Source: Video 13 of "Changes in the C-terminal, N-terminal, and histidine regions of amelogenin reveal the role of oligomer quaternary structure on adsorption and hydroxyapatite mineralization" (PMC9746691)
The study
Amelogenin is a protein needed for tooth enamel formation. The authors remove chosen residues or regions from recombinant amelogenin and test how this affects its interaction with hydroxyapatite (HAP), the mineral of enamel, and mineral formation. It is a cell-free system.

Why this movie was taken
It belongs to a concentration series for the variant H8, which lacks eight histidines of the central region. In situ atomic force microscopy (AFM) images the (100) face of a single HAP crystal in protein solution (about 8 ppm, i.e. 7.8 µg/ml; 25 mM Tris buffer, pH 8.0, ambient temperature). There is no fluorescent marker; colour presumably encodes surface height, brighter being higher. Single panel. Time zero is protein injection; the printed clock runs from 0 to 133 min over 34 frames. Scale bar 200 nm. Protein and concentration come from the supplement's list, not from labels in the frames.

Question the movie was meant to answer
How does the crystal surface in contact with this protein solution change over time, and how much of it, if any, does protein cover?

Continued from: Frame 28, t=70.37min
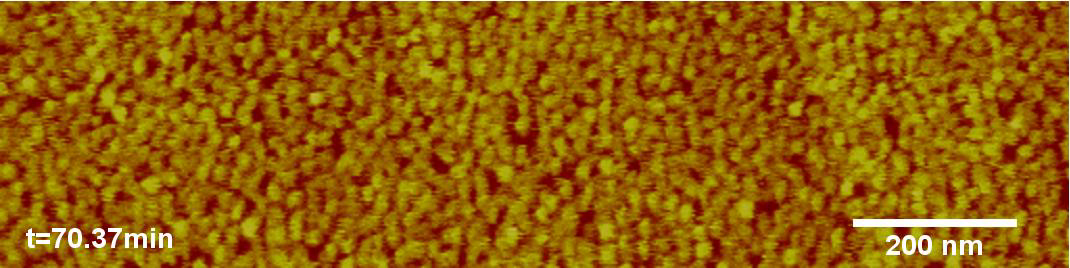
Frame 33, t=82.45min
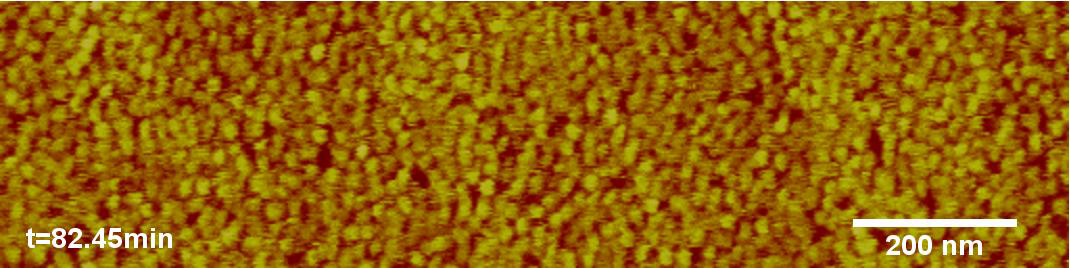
H8 remains at its plateau near 70% coverage, and another 12 min brings small adjustments around existing gaps but no resolvable net gain. The elongated bare patch and two compact holes can still be matched after roughly 27 nm of shared drift, so most of the layer stays firmly bound and these openings neither fill nor spread.

The bright particle that had appeared inside one hole does not last as a distinct unit. Within about 2.5 min only weak, streaky material marks its place, the side strips of the U are covered, and a compact opening remains below. That opening later becomes an oblique slit and now a patchy low area. H8 was probably held loosely there, then shifted or spread over the strips, perhaps with late arrivals; the tip may have helped.

A long height boundary, probably a buried step, keeps its position relative to the patch, so there is no sign of mineral growth beneath the protein. No second tier is evident.

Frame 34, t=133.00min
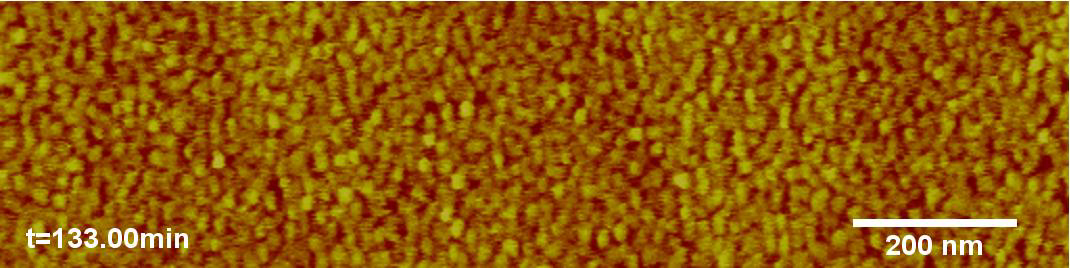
H8 still forms a single layer of discrete particles on the hydroxyapatite face after another 50 min, with no measurable gain in coverage. The field has drifted by about 180 nm, but most of it is still shared with the earlier view, so the same ground can be compared. The layer neither spread into a continuous film nor built a second tier, and bound oligomers have not visibly coarsened. Particles look narrower than at the start, about 15 nm instead of about 20 nm at mid-height, probably because crowding hides their lower flanks, although smaller late arrivals could contribute.

The gaps have shrunk in place. The elongated bare patch is now a pair of slits with about half its former area, the hole that had once been U-shaped is largely covered, and no deep, wide opening remains. Late H8 probably settled there, or neighbours edged in; a blunter tip would exaggerate the change.

Part of the old particle pattern survives 50 min, so some H8 stays bound, but many individual units can no longer be matched, so the layer is slowly exchanged or rearranged. The buried long steps still show as height boundaries within about 5 nm of their original places relative to the layer, giving no sign of mineral growth or dissolution beneath it.

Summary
H8 coats the hydroxyapatite (100) face as a layer of separate particles, probably oligomers, which bind to the mineral and stay discrete. At 0 min the terraces are almost bare, and by 2 min bound particles have nearly tripled. Apparent coverage climbs to about 30% at 4.7 min and just under half at 9.6 min as similar-sized particles, about 20 nm wide, fill bare sites. The rate roughly halves after 7 min and keeps falling, with coverage near 55–60% by 14–17 min.

This is not yet a plateau. Small gains add up until about 36 min, when coverage reaches 65–75%, depending on the height taken as the particle edge. It then stops rising, but deep gaps keep closing: those above 400 nm² fall from about 40 at 16.5 min to 6 at 58 min and none at 133 min. Neighbours keep their arrangement between scans, while over tens of minutes the pattern slowly changes. The last frame overlaps the earlier ones after about 180 nm of drift and shows known gaps shrunk in place. No second tier forms.

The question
The movie answers the coverage question in outline: H8 at this concentration changes a nearly bare face (0 min) into one mostly covered by a particulate monolayer. Most binding happens within about 15 min (0, 4.7, 9.6 and 16.5 min), and slow infill follows (29.8, 45.8, 133 min). The absolute value is uncertain: in the packed layer it varies from about 55 to 75% with the cut-off, and tip broadening and unresolved narrow gaps add to this.

The mineral shows no response: the long steps stay within about 5 nm of their original places relative to the layer, even at 133 min. In the companion movie of the full-length protein (M179) at twice this concentration, only about a tenth of the face is covered at 32 min and roughly a fifth after 4 h. This suggests that H8 binds much more readily, though concentrations and crystals were not matched.

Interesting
1. A common packing limit. At 31 ppm, H8 fills the face within about 7 min, yet ends with a similar particle density (about 2,000 per µm²) and apparent coverage. Packing or repulsion between particles therefore probably sets the final state, while supply sets the speed. Confidence: moderate. Test: vary ionic strength and compare with random-adsorption models.

2. Firm for minutes, remodelled over tens of minutes. Most particles match between scans, but the arrangement becomes progressively less similar over 25–50 min, and one newcomer on bare mineral faded within a scan (24.7 to 27.3 min). This could mean two binding strengths or slow exchange. Confidence: low to moderate, since infill and the tip also change the pattern. Test: rinse with buffer, vary scan force, and follow exchange of labelled H8.

3. Possible rows. At 45.8 and 133 min the particle texture is weakly strongest along the direction of the long steps, hinting at guidance by the lattice. It is inconsistent between scans, and scanning itself adds direction. Confidence: low. Test: rotate crystal and scan direction independently.

